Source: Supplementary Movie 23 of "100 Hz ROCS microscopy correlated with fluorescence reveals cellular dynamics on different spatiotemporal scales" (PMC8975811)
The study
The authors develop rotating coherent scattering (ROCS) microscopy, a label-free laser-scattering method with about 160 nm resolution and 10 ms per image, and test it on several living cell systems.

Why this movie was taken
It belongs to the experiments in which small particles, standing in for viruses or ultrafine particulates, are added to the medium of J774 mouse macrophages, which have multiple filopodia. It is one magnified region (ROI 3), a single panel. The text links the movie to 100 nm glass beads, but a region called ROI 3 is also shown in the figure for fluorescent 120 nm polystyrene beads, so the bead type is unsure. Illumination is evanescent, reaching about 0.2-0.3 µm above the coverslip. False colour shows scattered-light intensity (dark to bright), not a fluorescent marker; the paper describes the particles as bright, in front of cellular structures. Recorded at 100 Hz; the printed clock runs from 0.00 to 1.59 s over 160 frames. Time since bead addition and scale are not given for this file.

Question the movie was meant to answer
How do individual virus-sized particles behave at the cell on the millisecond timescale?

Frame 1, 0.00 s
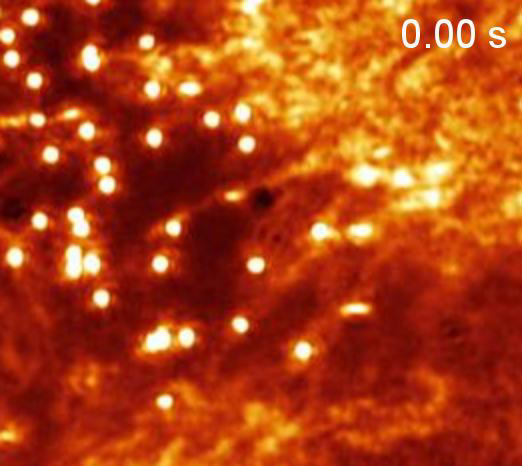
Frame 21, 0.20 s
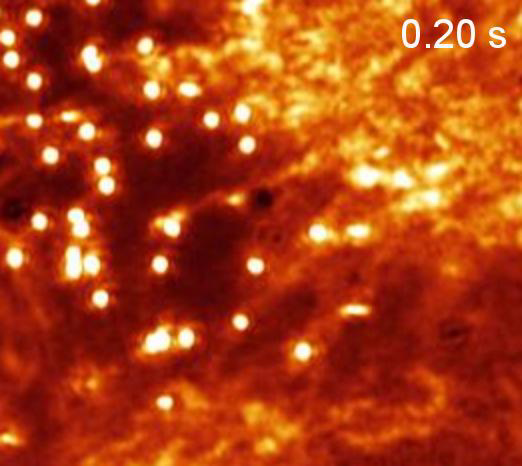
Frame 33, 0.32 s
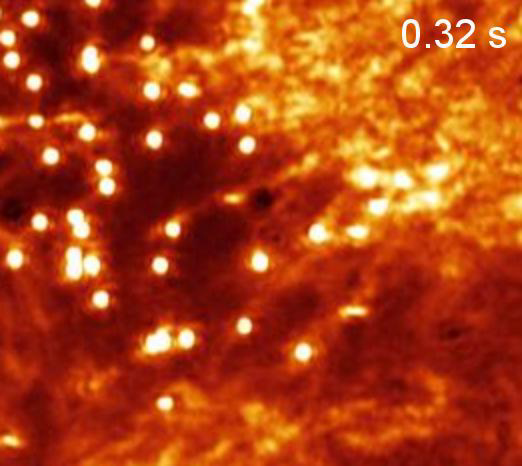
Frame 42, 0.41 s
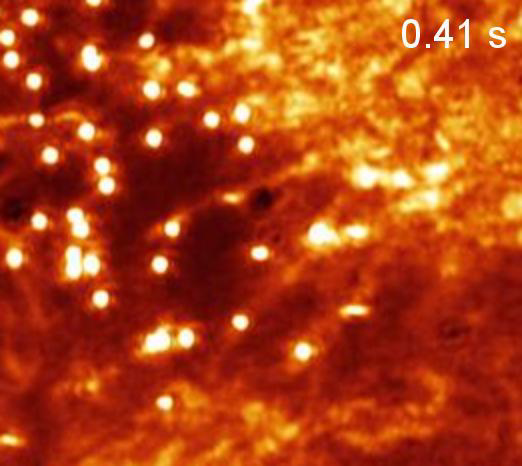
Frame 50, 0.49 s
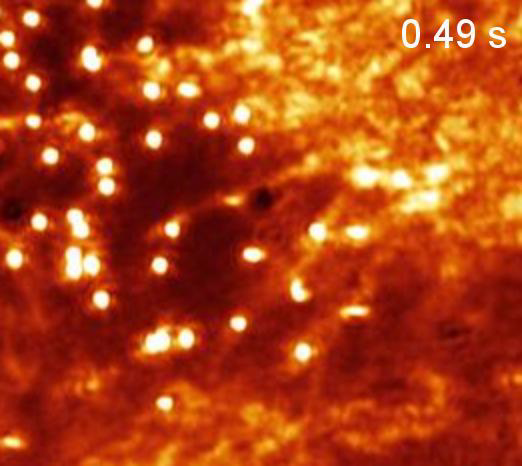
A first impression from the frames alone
A held bead creeps along the axis of a filopodium-like strand. Across the sheets this bead shifts progressively along the strand, away from the main cell mass. The total is about eight display pixels, roughly 0.2 µm on the scale used in the notes. A single held bead just below it keeps its place, so stage drift does not explain the shift. The notes record only jitter and flicker here. The mean speed would be about 0.12 µm/s on the printed clock, or about 25 nm/s if real time is five times longer. The slower value is plausible for actin-coupled transport on a protrusion. That mechanism is inference: the strand leaves the field, so the direction of its cell body is unknown, and tether relaxation or strand sliding could give the same path.

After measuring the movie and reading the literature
One attached bead drifts slowly along a strand
One virus-sized bead held on a thin strand beside macrophages moved about 0.13 micrometres along that strand in jerky, partly reversing steps while its nearest neighbour stayed put, but the recording is too short to tell active transport from sliding or chance hopping.

What cannot be said comes first: the cause is untested. There is no drug, actin label or longer track for this field, and the one statistical test for steady drift is borderline.

What is seen is one bead in one recording. It moves 7.2 pixels, about 134 nm, after correction for the common drift of eight held beads, while the bead below moves under 0.2 pixel. Motion keeps to the strand: the spread along it is nearly nine times that across it, and its direction, -8.5 degrees, agrees with the strand ridge at -7.3 degrees. Both edges of the bead image shift together, so strand brightness does not fake it.

"Creeps" is too smooth. The bead advances mostly in two bouts, around frames 45-60 and 105-118, and goes partly back after frame 145.

The printed clock is probably wrong by five. Movie 22 holds the same 160 frames but prints 0.05 s each, and Movie 25, on that same clock, shows its stated 2 Hz flashes every tenth frame. The speed is then about 23 nm/s, the reader's slower alternative.

Is it transport? Tethered jitter plus drift fits better than jitter plus random walk (AIC 7.1). Yet driftless simulations do as well in about 5 % of runs (4.6 % of 152; 4 of 80), before correcting for the bead having been picked by eye, and random walks give this net shift in 20-39 % of runs. I favour carriage only slightly (55 %), and actin coupling is about 20 %. The bead moves away from the bright macrophage; the wider view does not show which cell owns the strand.

In that view 11 of 397 bright spots move more than 90 nm. Of nine fitted, three prefer drift by AIC above 6. One, 3.9 µm to the left, drifts 202 nm almost steadily, and none of 58 driftless simulations matches its model advantage. It is a better candidate than the reported bead, but no strand visibly joins the two and their steps do not correlate.

The source paper treats bound beads as fluctuating in place and reports no drift along strands. The phenomenon is familiar: papillomavirus particles diffuse along or ride protrusions at about 37 nm/s, and beads on lamellipodia drift at about 47 nm/s with actin flow. What is left as new is only the setting. This is a real, small, probably ordinary case; long 100 Hz tracks with labelled actin and latrunculin would decide it.

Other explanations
1. One-dimensional diffusion or hopping between sites along the strand (about 40 %). For: pauses, reversal, net shift within chance (p = 0.20-0.39). Against: AIC 7 for drift.
2. Passive sliding or slackening of the strand or tether (part of the 55 %, at least as likely as actin coupling). For: a flickering spot further along also ends about 5 px left, raw correlation 0.64. Against: correlation 0.10 after detrending and -0.02 for steps; that spot is poorly localised, so the test is weak.
3. Stage drift (under 1 %): references within 1.7 px.
4. Strand brightness merging with the bead (under 2 %): both edges shift together.
5. Spliced or repeated frames (under 1 %): even frame differences of 5.1-6.5.
6. Bulk flow or whole-cell motion (under 3 %): neighbours static; displaced spots point in different directions.

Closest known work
Nearest: PMC2518865 (opened in passages). HPV-16 pseudoviruses at 20 Hz on HeLa cells show confinement, confinement with slow drift, one-dimensional diffusion along protrusions, and directed retrograde motion at 2.2 µm/min (37 nm/s) matching actin flow; VSV, SFV and SV40 only diffuse. Same: virus-sized particle moving in one dimension on a protrusion at similar speed. Differs: viral receptors, HeLa, long tracks, actin marker, inhibitors.
PMC5299216 (opened in passages): poly-lysine beads on 3T3 lamellipodia drift at 46.6 ± 23.3 nm/s with restricted diffusion, driven by actin turnover. Same: inert bead, drift plus restricted jitter. Differs: lamellipodium, bead placed by trap, inhibitors.
PMC4785137, PMC7454755 and PMC9412521: search entries only.
PMC8975811 (source, opened): same beads and cells, no such drift reported.
Left as new: only the setting, one bead without a viral ligand on a macrophage-associated strand, mechanism unknown.

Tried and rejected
Drift, brightness merging and frame errors: rejected. Shared sliding with the flickering spot: no shared fluctuations. Coordinated carriage in the wide field: directions mixed; some spots in that list lie on the drawn box edge or cell texture, so I count only the bright set with the box excluded, which may still include some texture. Registration of Movie 25 to Movie 22 was poor (peak 0.45), though the commonest frame offset was 0 (55 %): weak support for the clock only.

